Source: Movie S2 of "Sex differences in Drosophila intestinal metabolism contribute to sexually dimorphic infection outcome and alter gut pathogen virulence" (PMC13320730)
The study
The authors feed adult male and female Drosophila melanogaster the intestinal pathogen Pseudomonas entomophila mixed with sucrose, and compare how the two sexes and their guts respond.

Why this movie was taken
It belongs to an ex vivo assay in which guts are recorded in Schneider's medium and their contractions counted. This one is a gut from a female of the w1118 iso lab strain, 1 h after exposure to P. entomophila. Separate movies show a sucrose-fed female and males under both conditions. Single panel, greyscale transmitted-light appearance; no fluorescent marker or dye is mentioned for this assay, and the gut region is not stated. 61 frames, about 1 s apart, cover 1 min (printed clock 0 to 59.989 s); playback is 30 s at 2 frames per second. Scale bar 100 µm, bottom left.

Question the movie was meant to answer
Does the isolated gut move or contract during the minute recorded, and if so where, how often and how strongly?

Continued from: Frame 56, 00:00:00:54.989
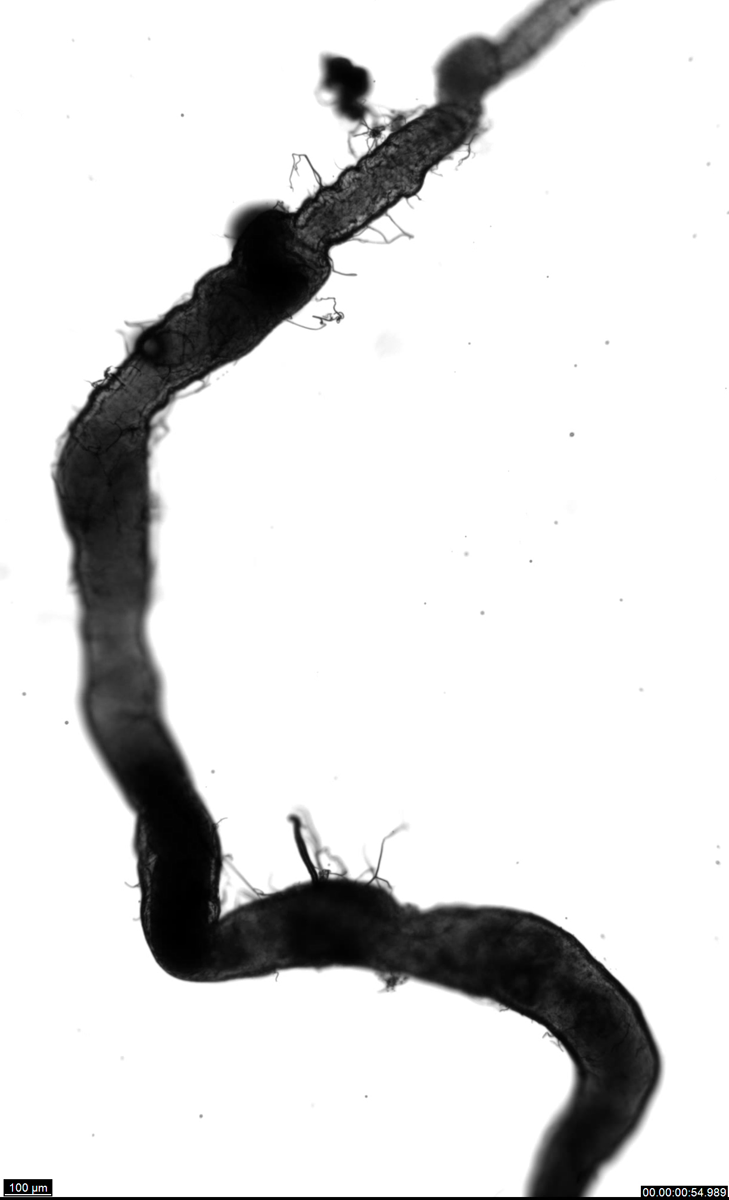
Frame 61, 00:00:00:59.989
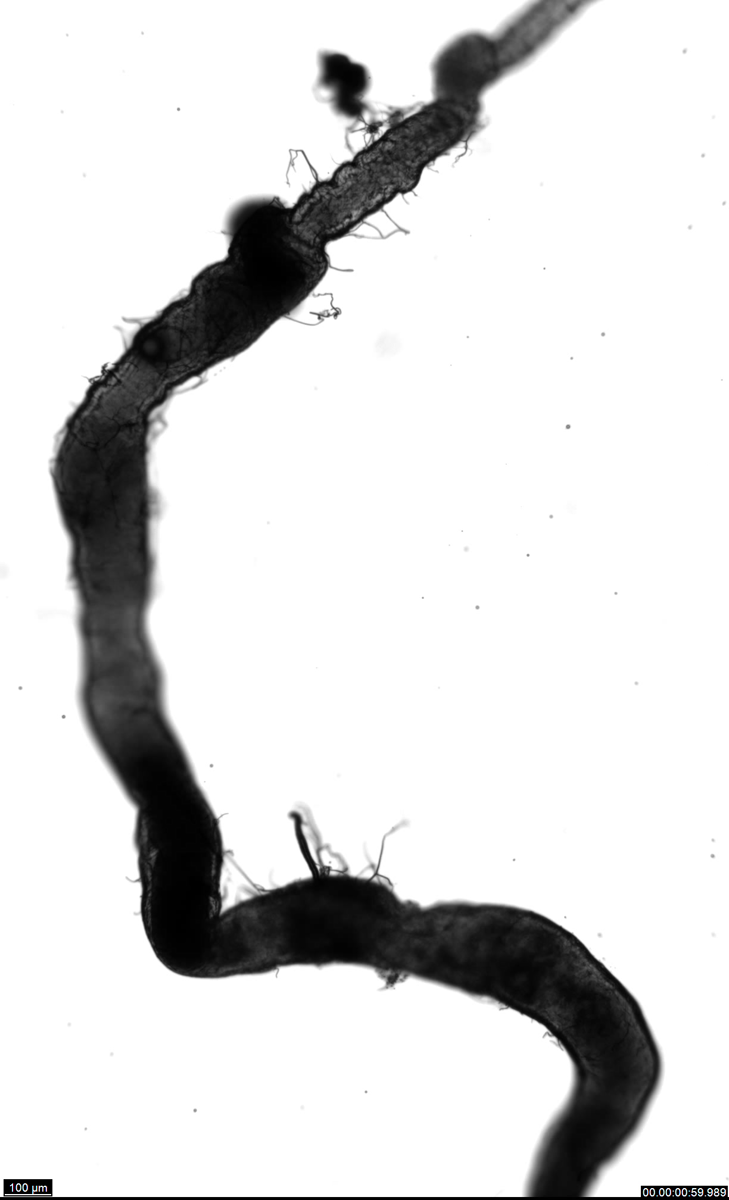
Circular muscle makes no new squeeze and the gut ends the minute quiet. The pale stretch keeps a shallow indentation, about 5% narrower than at the start, with no new bulge, and the dark contents hold their front. The segment between upper bend and contents shortens a little more, back almost to its starting length, so the stretch produced by the squeezes is largely reversed.

The swelling, upper bend and dark-filled limb continue to shift slightly together, and the wall slides a little farther past the small round body, while the last bend holds. Free particles drift farther in the same direction, so slow flow or settling is a sufficient explanation for the common shift.

Over the minute, this gut made three squeezes in the same pale patch, peaking near 17, 39 and 43 s and each narrowing it by about 13–15%, and one of similar depth in the limb entering the last bend near 25 s. Each ring in the pale patch moved only some 30–45 µm, and no wave travelled along the gut. The muscle is therefore still contractile after exposure, but mixes rather than expels contents. Whether infection raised or lowered this activity needs the sucrose-fed female for comparison.

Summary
A fly gut moves its contents with two layers of visceral muscle: circular fibres narrow the tube and longitudinal fibres shorten or bend it. In this isolated gut, activity must come from the muscle, from local hormones or from any nerve cells left on it. From the first seconds the scalloped stretch pivots slowly about the swelling, continuing to about 44 s and then partly returning. It hardly changes length early on, so a passive swing or a pull from gut beyond the field is likely. Circular muscle in the pale stretch before the dark-filled bend starts a squeeze at about 16 s, narrows the tube by about 15% at 17 s and relaxes by 25 s. It squeezes again, by about 15%, at 37–39 s, and a third time at 42–43 s, by about 13%, before the second has released. Each ring starts nearer the dark contents and moves some 30–45 µm away from them within a second. A separate squeeze of about 14% in the limb entering the last bend peaks near 25 s and has mostly eased by 33 s. Squeezes lengthen the tube locally and push its neighbours; the length returns as muscle relaxes. From 47 s there is only relaxation and a common shift that medium flow could explain. The dark contents hardly advance.

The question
Yes, this gut contracts, but weakly and locally. Four squeezes are visible in the minute: three in the same patch of the pale stretch, peaking at about 17, 39 and 43 s, and one in the limb entering the last bend near 25 s. Each narrows the tube by about 13–15%. They are best seen at 15.989–16.991 s, 24.991 s, 36.990–38.991 s and between 41 and 44 s. The spacing in the pale patch, 22 s and then 4 s, is uneven, and no peristaltic wave travels along the gut. The movie answers clearly whether and where the visible gut contracts, and how often and how strongly within this minute. Longer-term rate remains open, some bending may be passive and part of the gut lies outside the field. It cannot show an effect of infection or sex by itself, although other work reports that P. entomophila inhibits contractions of female guts ex vivo (PMC13671641).

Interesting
1. All three pale-stretch squeezes arise in the same muscle patch, near the dark contents, and each ring shifts the same short way, away from those contents. This could be a local pacemaker, or a response to stretch by the contents. Repetition and direction are fairly certain, but which end is the mouth side is not, so the shift cannot be called forward or backward. Longer recordings with a calcium reporter in visceral muscle, with regional markers and with and without stretching the lumen, would test this.

2. The front of the dark contents stays put through the squeezes while the segment beside it bulges. The contents may be a stiff plug, or the front may mark a regional boundary or thicker wall. The stable front is clear, its cause a guess. Dyed food or fluorescent beads, with regional markers, would separate these.

3. As each ring tightens, the gut between the upper bend and the dark contents lengthens by about 11–24 µm and bows, and it shortens again on release. Circular squeezing of a nearly constant volume explains this without longitudinal contraction, whereas other ingested bacteria contract longitudinal fibres (PMC6138423). The lengthening is measured, but the state of the longitudinal layer is not. Imaging calcium in both layers, with the gut pinned at intervals, would tell.

